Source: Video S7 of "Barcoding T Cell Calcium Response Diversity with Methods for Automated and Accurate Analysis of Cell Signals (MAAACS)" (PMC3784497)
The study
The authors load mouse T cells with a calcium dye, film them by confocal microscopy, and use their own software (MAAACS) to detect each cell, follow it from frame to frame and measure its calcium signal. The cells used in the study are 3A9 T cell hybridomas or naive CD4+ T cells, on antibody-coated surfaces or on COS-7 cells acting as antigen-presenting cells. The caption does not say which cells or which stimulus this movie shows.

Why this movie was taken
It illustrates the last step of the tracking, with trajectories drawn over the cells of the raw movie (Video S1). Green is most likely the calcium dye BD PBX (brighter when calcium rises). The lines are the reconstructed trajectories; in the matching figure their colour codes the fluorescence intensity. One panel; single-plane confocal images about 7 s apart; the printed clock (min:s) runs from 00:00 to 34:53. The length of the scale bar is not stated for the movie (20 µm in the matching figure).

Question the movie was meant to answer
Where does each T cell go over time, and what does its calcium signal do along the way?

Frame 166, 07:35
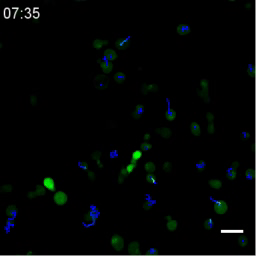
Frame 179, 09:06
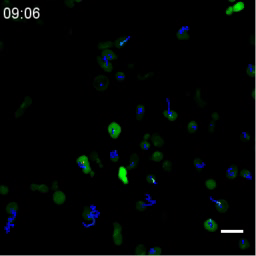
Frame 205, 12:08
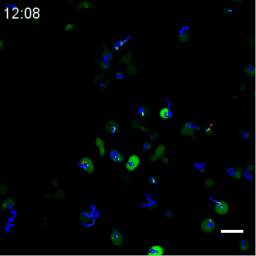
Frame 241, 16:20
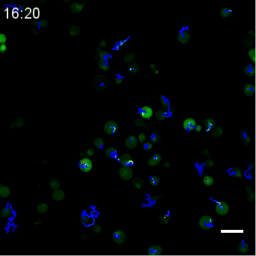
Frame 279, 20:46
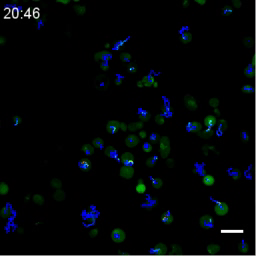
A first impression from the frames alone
Bright doublets light up together, unlike other touching cells. Frames: at four well-separated places two touching or adjacent bodies are strongly bright together. The upper-left pair rose within one frame according to the notes. Touching residents in the central cluster usually do not rise together. This suggests two kinds of contact. Inference: the doublets may be sister cells still joined by a cytoplasmic bridge, which is plausible in a proliferating hybridoma. They could also be single bilobed cells, or pairs that met the same presenting cell at once. Unequal fading (upper left, right of centre) argues against a fully shared cytoplasm, unless one body left focus.

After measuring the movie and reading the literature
Many bright T-cell pairs look like one cell
Most closely paired spots that flash with calcium together in this movie (22 of 32 events) were already one continuous body before the flash, so they are probably one stretched T cell, but only one of the four pairs first noticed clearly passes that test.

What cannot be tested comes first. The movie has one calcium dye and one optical plane every 7 s, so it cannot show whether two bright bodies share a membrane or a nucleus. The continuity test that I could run is clearly passed by only one of the four doublets named.

The cells are 3A9 T hybridomas landing and crawling on COS-7 presenting cells (Video S1 title card). The first reader saw four doublets light together and proposed joined sister cells.

The observation holds in 4 of 4: both bodies rise in the same frame. The contrast with resident neighbours also holds. Bodies 8-16 pixels apart and tracked together for at least 100 frames rose together in 1 of 62 onsets, no more than distant bodies (about 5%); those together for under 45 frames did so in 33 of 127, and changing the threshold kept the pattern.

What are the synchronous pairs? I measured the brightness dip between the two bodies before each onset. Of 32 separate synchronous events, 22 were one continuous body, 4 partly joined and 6 separated. Separated close pairs rose together in 13 of 166 cases, close to background. So most synchronous pairs in this movie are probably one stretched cell, often split by my own detector, and some separated ones may be coincidence. Continuity is not a perfect sign: 8 of 25 continuous pairs at 8-16 pixels did not rise together.

The named doublets differ. Upper left is one pear-shaped body, becomes an hourglass, flashes, and ends as one body of resident size; its small lobe has about a third of a cell's area. This is the best single-cell case. Upper right was two separate spots, joined during the flash; one lobe then emptied while the other rounded up. Left edge is cut by the frame and only partly joined. Right of centre is two bodies with a gap and no clear merger. For the last two, joined sisters, shared activation or coincidence remain open.

The paper does not report synchronous pairs. It treats peanut shapes as two crossing cells, says that hybridoma shape changes break tracks, and cites rounding after calcium rise. Video S5 marks each named doublet with two spots in some frames. If a doublet is one cell it is briefly counted twice; whether that reached the published statistics is unknown.

T-cell arrest and rounding with calcium are established. What remains is a tracking caution from one field, without an independent repeat. A membrane or nuclear dye with a short z-stack would decide it.

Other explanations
(a) Sister cells joined by a cytoplasmic bridge: about 12% for the named doublets, higher for left edge and right of centre. For: same-frame onset; two similar bodies at the left edge rise and fall together f239-246. Against: pairs short-lived, unequal lobes in upper left, no division seen producing them; not tested with a bridge marker. (b) Two T cells activated together by one presenting cell or by contact: about 10%. Against: touching pairs kept >=100 frames are synchronous in 1/62 onsets. But that control is residents, mostly settled, so newly arrived neighbours are not excluded. (c) Chance: separated close pairs are synchronous in 13/166, against about 5% for distant pairs, so some of the 6 separated events, possibly including upper right or right of centre, may be coincidence; about 10-15% each. (d) Optical bleed into a neighbour: possible for pairs under 8 px (15/15 synchronous), unlikely for separated lobes. (e) Detector splitting one body: accounts for many of the 22 continuous events; it is the measuring side of the favoured explanation and does not make the calcium rise unreal.

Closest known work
Nearest opened: PMC3784497 itself. Same: peanut shapes in this movie, detected as two targets, shape change breaking tracks. Left as new: only a count, that 22 of 32 synchronous close pairs were continuous before the flash while separated pairs were near background; that is a tracking caution, not new biology. PMC5747518 (opened, passages): pauses of crawling T cells coincide with calcium signals; cites Negulescu 1996 for rounding and lists Donnadieu 1994 on shape and calcium (neither opened). PMC2928276 (abstract only): TCR activation stops migration and cells lose the uropod. PMC11809811 (abstract only): T-cell shape change causes identity errors in tracking. Searches for synchronous calcium in contacting T cells or bridged lymphocyte sisters found no match; two searches do not establish absence.

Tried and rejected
Calcium onset driving rounding: 43 elongated bodies at onset went from median aspect 1.99 to 1.35 in 16 frames, controls 2.07 to 1.73; fraction under 1.4 was 0.59 vs 0.35 (p=0.007 uncorrected), but no difference at 2-12 frames (p 0.18-0.90); not claimed. Only 52 of 206 onsets with a measurable body were elongated, so most flashing cells are not bilobed. Continuity as a full explanation: rejected, 10 of 32 synchronous events were partial or separated and 8 of 25 continuous pairs at 8-16 px were not synchronous. Among 6 continuous pair-onsets with >=100 shared frames none was synchronous, so continuity alone also occurs between true neighbours. Short contact alone is not enough either: 94/127 short pairs were not synchronous. S5 shows one spot, not two, in several doublet frames. Sub-frame lag is too coarse to separate one cytoplasm from a bridge. Fixed-threshold left-edge sums follow brightness, not volume.

